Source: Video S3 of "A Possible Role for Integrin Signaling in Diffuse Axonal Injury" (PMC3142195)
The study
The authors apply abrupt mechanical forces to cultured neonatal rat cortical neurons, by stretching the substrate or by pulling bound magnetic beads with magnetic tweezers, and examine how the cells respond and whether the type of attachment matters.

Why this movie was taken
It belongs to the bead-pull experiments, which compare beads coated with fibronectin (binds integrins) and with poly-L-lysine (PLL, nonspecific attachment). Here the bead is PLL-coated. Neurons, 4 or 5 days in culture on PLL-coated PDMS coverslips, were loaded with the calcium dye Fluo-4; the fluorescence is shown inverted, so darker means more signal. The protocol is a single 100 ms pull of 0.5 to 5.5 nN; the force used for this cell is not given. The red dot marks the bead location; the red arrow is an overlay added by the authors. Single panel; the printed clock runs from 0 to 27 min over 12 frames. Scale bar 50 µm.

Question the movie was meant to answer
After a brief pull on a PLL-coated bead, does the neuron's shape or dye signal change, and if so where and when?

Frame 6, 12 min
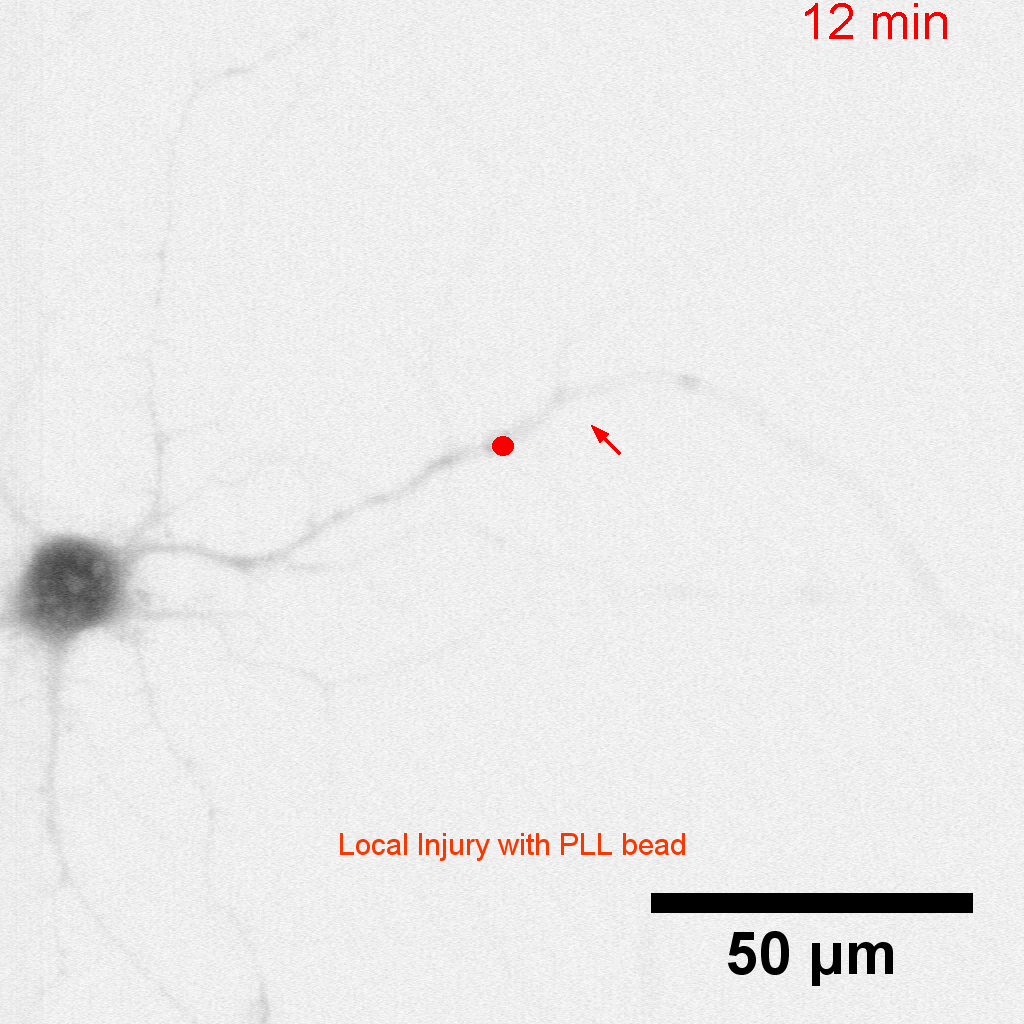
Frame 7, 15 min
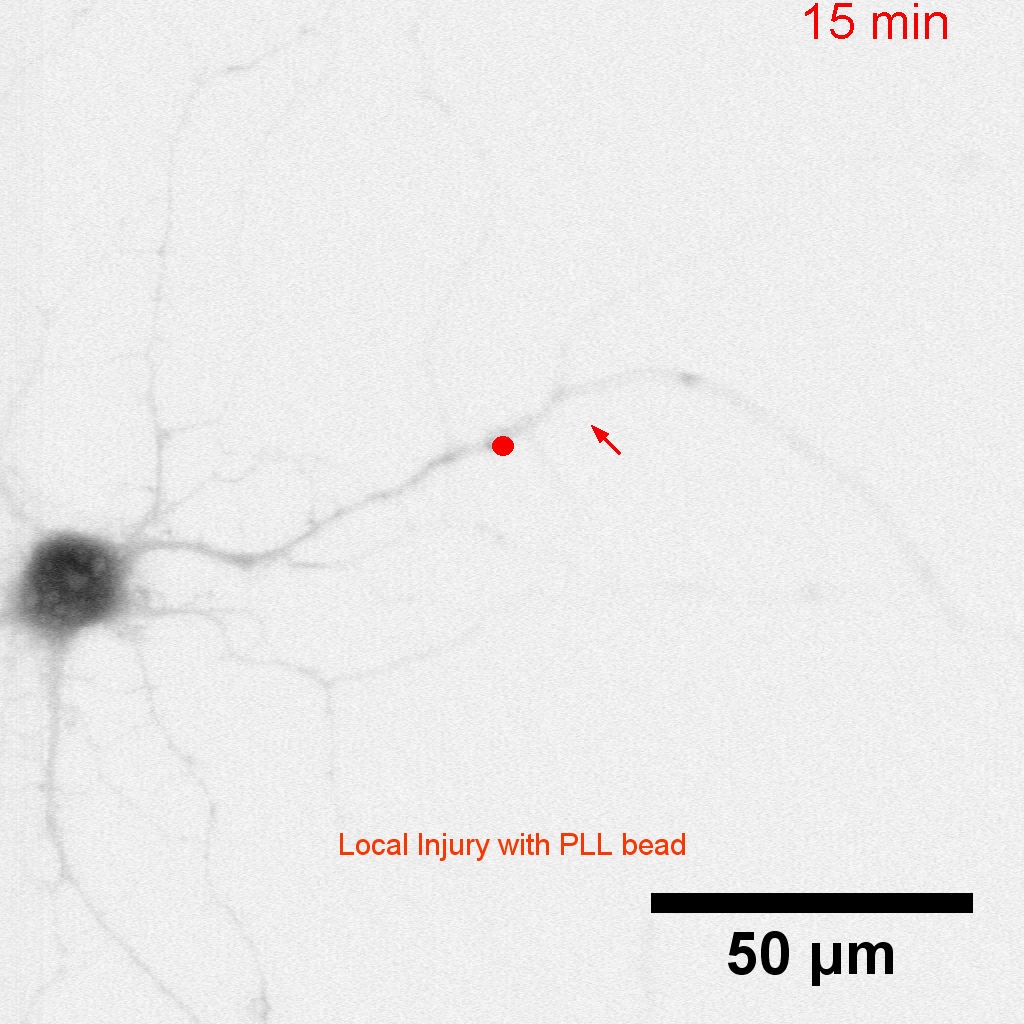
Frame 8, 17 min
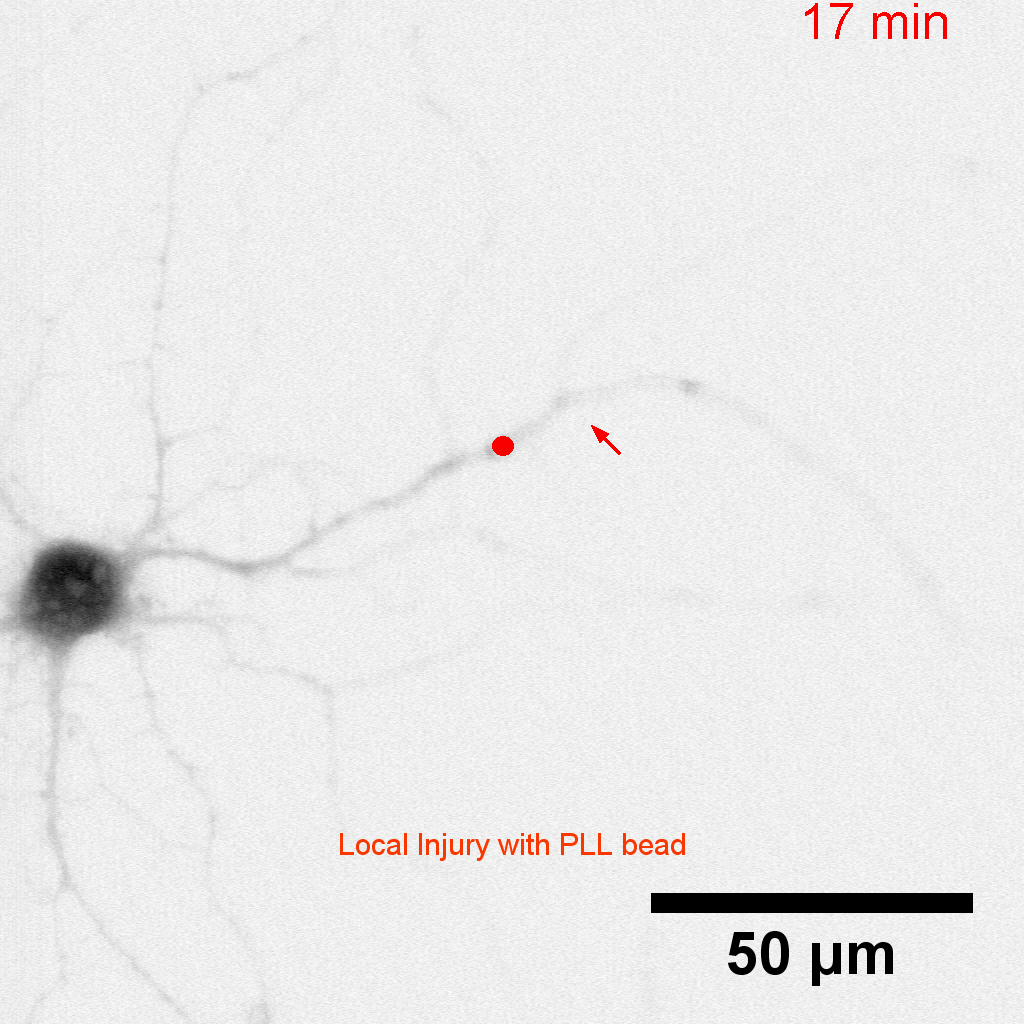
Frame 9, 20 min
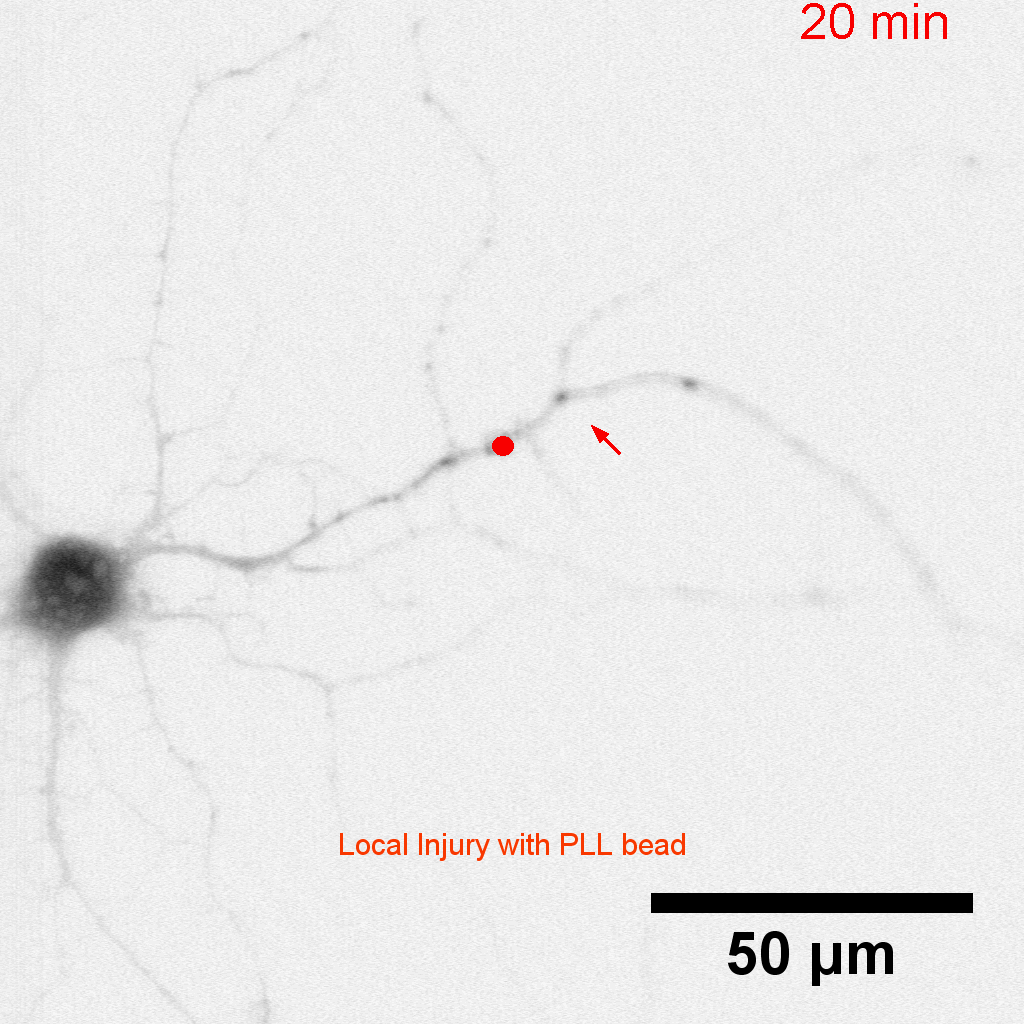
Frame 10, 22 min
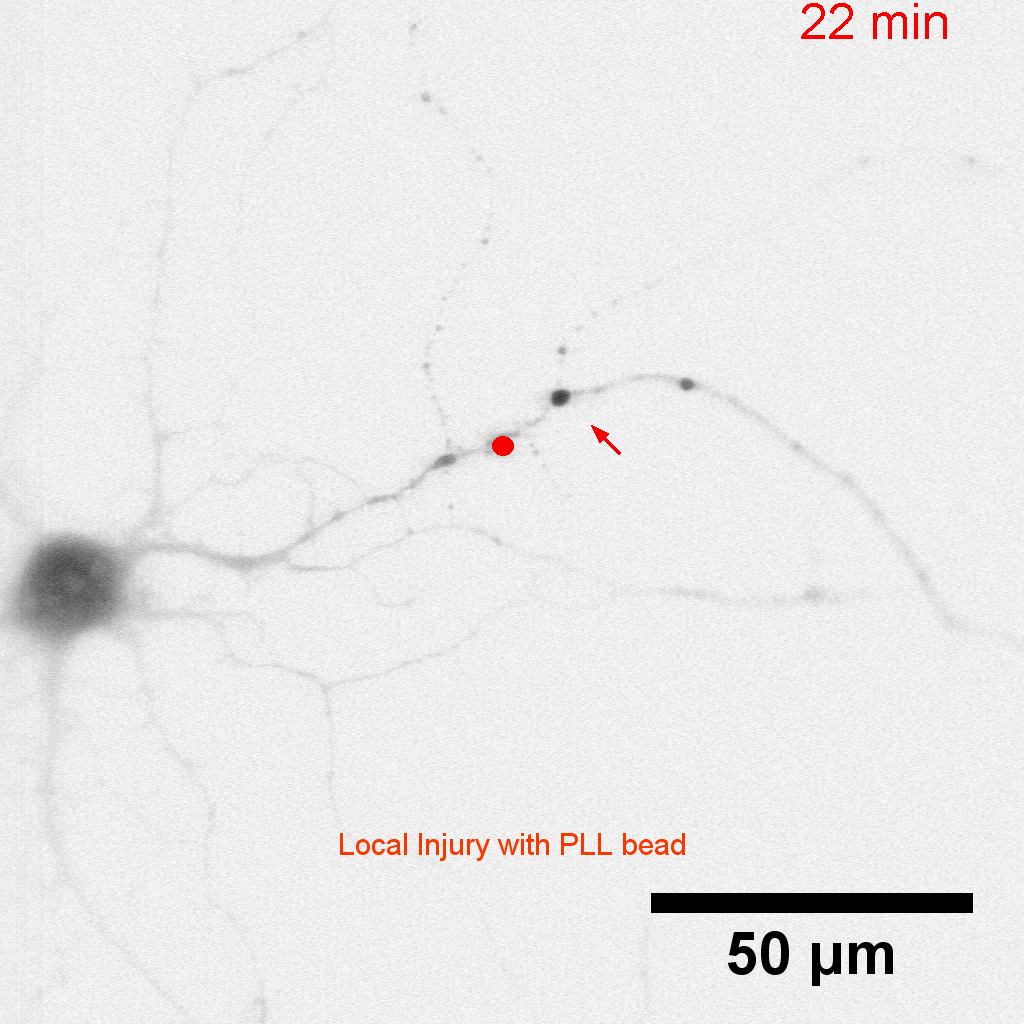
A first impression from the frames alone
Two-stage local response: the signal rises first, and beading follows about 8 min later. The frames show the pulled neurite brightening above the rest of the arbor at 12 min while smooth, then beading at 20 to 22 min. Such a lag fits slow calcium loading that crosses a threshold for calpain action or microtubule loss, rather than immediate tearing. That mechanism is inference. Focus also changes and the pull time is not marked, so the true latency is unknown.

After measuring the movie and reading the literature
Pulled neurite brightens before it forms beads
In the one neuron filmed, the calcium-dye signal in the branch tugged by a bead rose to about 1.4-1.8 times its starting level three or four frames before beads appeared, but the cause, the time of the tug and the real frame interval are unknown.

In the one neuron filmed, the neurite carrying a PLL-coated bead brightens before it beads. The tests needed for a cause are missing: no volume marker, no marked pull, no second cell and no comparable unpulled movie.

At 12 min, four of five traced segments of the bead-bearing neurite and its branch stood at 1.4-1.8 times baseline. The segment next to the soma did not (1.07), nor did five of five comparison neurites (0.94-1.10) or the soma (0.92). Background and noise were constant. Beading was firm at 22 min and, beyond the bead, beginning at 20 min. Blurring showed that beads as large as those at 22 min would have been detected earlier; smaller ones might not. So the observation holds as an order of events.

Several measurements cut against a tidy two-stage story. The proximal beading index was higher in the first frame than at 20 min, and a few varicosities were present from the start. The far distal neurite brightened about fourfold without a rise in the index. All comparison neurites, and weakly the soma, brightened at 15-17 min without obvious beading, so brightening of that size does not suffice for beading. The second jump at 20 min also appears in an unpulled branch.

Focus is the main rival. Distal neurites dim at 7-10 min. One lower-right branch dims equally but returns only to baseline, while the pulled neurite overshoots. That makes focus an unlikely sole cause, on the strength of one matched branch.

The minutes are unreliable. Fig. 3K prints this cell, with the brighter unbeaded neurite at 5m and the first swelling at 10m, so the order is in print although the passages I read do not discuss it. Its last four panels match, by eye, movie frames labelled 20-27 min. Methods give a third interval. The lag is three to four frames; the delay from the pull is unknown.

Mechanism cannot be told. Fluo-4 mixes calcium with volume. In the paper's stretch assay calpain inhibition did not reduce swelling and ROCK inhibition did. Its calcium test lasted under two seconds. Video S2 is beaded from its first frame and cannot test the lag.

The nearest opened paper, PMC7508847, reports Fluo-4 rise with spheroids after axotomy. PMC7886671 proposes calcium before varicosities under mechanical stress; PMC9494812 finds swellings forming without it. What remains is one case in which an unbeaded shaft brightens first: a new case of a known kind.

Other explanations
(1) Focus or height change. For: defocus at frames 4-5; the second jump also appears in an unpulled branch; a finite window loses out-of-focus light. Against as sole cause: the matched lower-right branch returns to 0.92-0.97, one control branch only. About 0.2 as sole cause; likely as contributor. (2) Volume or dye redistribution without calcium change. For: signal scales with volume, no reference dye. Against: apparent width in frames 6-8 is near that in frames 1-3, but blur-limited. About 0.2. (3) Cell-wide calcium or light change. For: soma and all neurites rise at 15-17 min. Against: not at 12 min. Explains frames 7-8 only. (4) Immediate tearing. For: pull time unknown, so latency from the pull is unknown. Against: the pulled shaft stays continuous for 3-4 frames after its signal rises. About 0.1. (5) ROCK-driven contraction with calcium as bystander: fits the paper's stretch pharmacology; untested here; about 0.3, compatible with a real early rise.

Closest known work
Nearest opened: PMC7508847 (passages): Fluo-4 in cut sympathetic axons, about twofold calcium rise before the catastrophic phase, mostly in nascent spheroids, Rho-dependent spheroid growth. Same: dye rise with beading. Differs: axotomy, and no obvious wave between spheroids. Left as new: a rise in the still unbeaded shaft after a local nonspecific bead pull, in one cell, already visible in Fig. 3K. PMC7886671 (review, passages opened): puffing induces varicosities within 5 s; proposes TRPV4 calcium influx and microtubule loss via MAP6. Same proposed order; differs in seconds, not minutes. PMC9494812 (passages opened): swellings form during flow injury independently of axonal calcium, needed only for persistence; argues against the reader's mechanism. Not opened, abstract openings only: PMC3373918 (oxidative spheroids and calcium), PMC7928400 (shockwave calcium transient).

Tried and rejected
Display gain or illumination step: rejected, background and noise constant. Repeated frames in main movie: none. Large beads hidden by blur in frames 6-8: rejected; small beads not excluded. Lateral drift: under 0.6 px. Focus as sole cause: disfavoured by one matched branch, not excluded. Fixing the pull time from Fig. 3K: dropped, no consistent offset between clocks. Video S2 as a repeat: uninformative (crude box sums there are dominated by background, so only visual beading and repeated values are used).

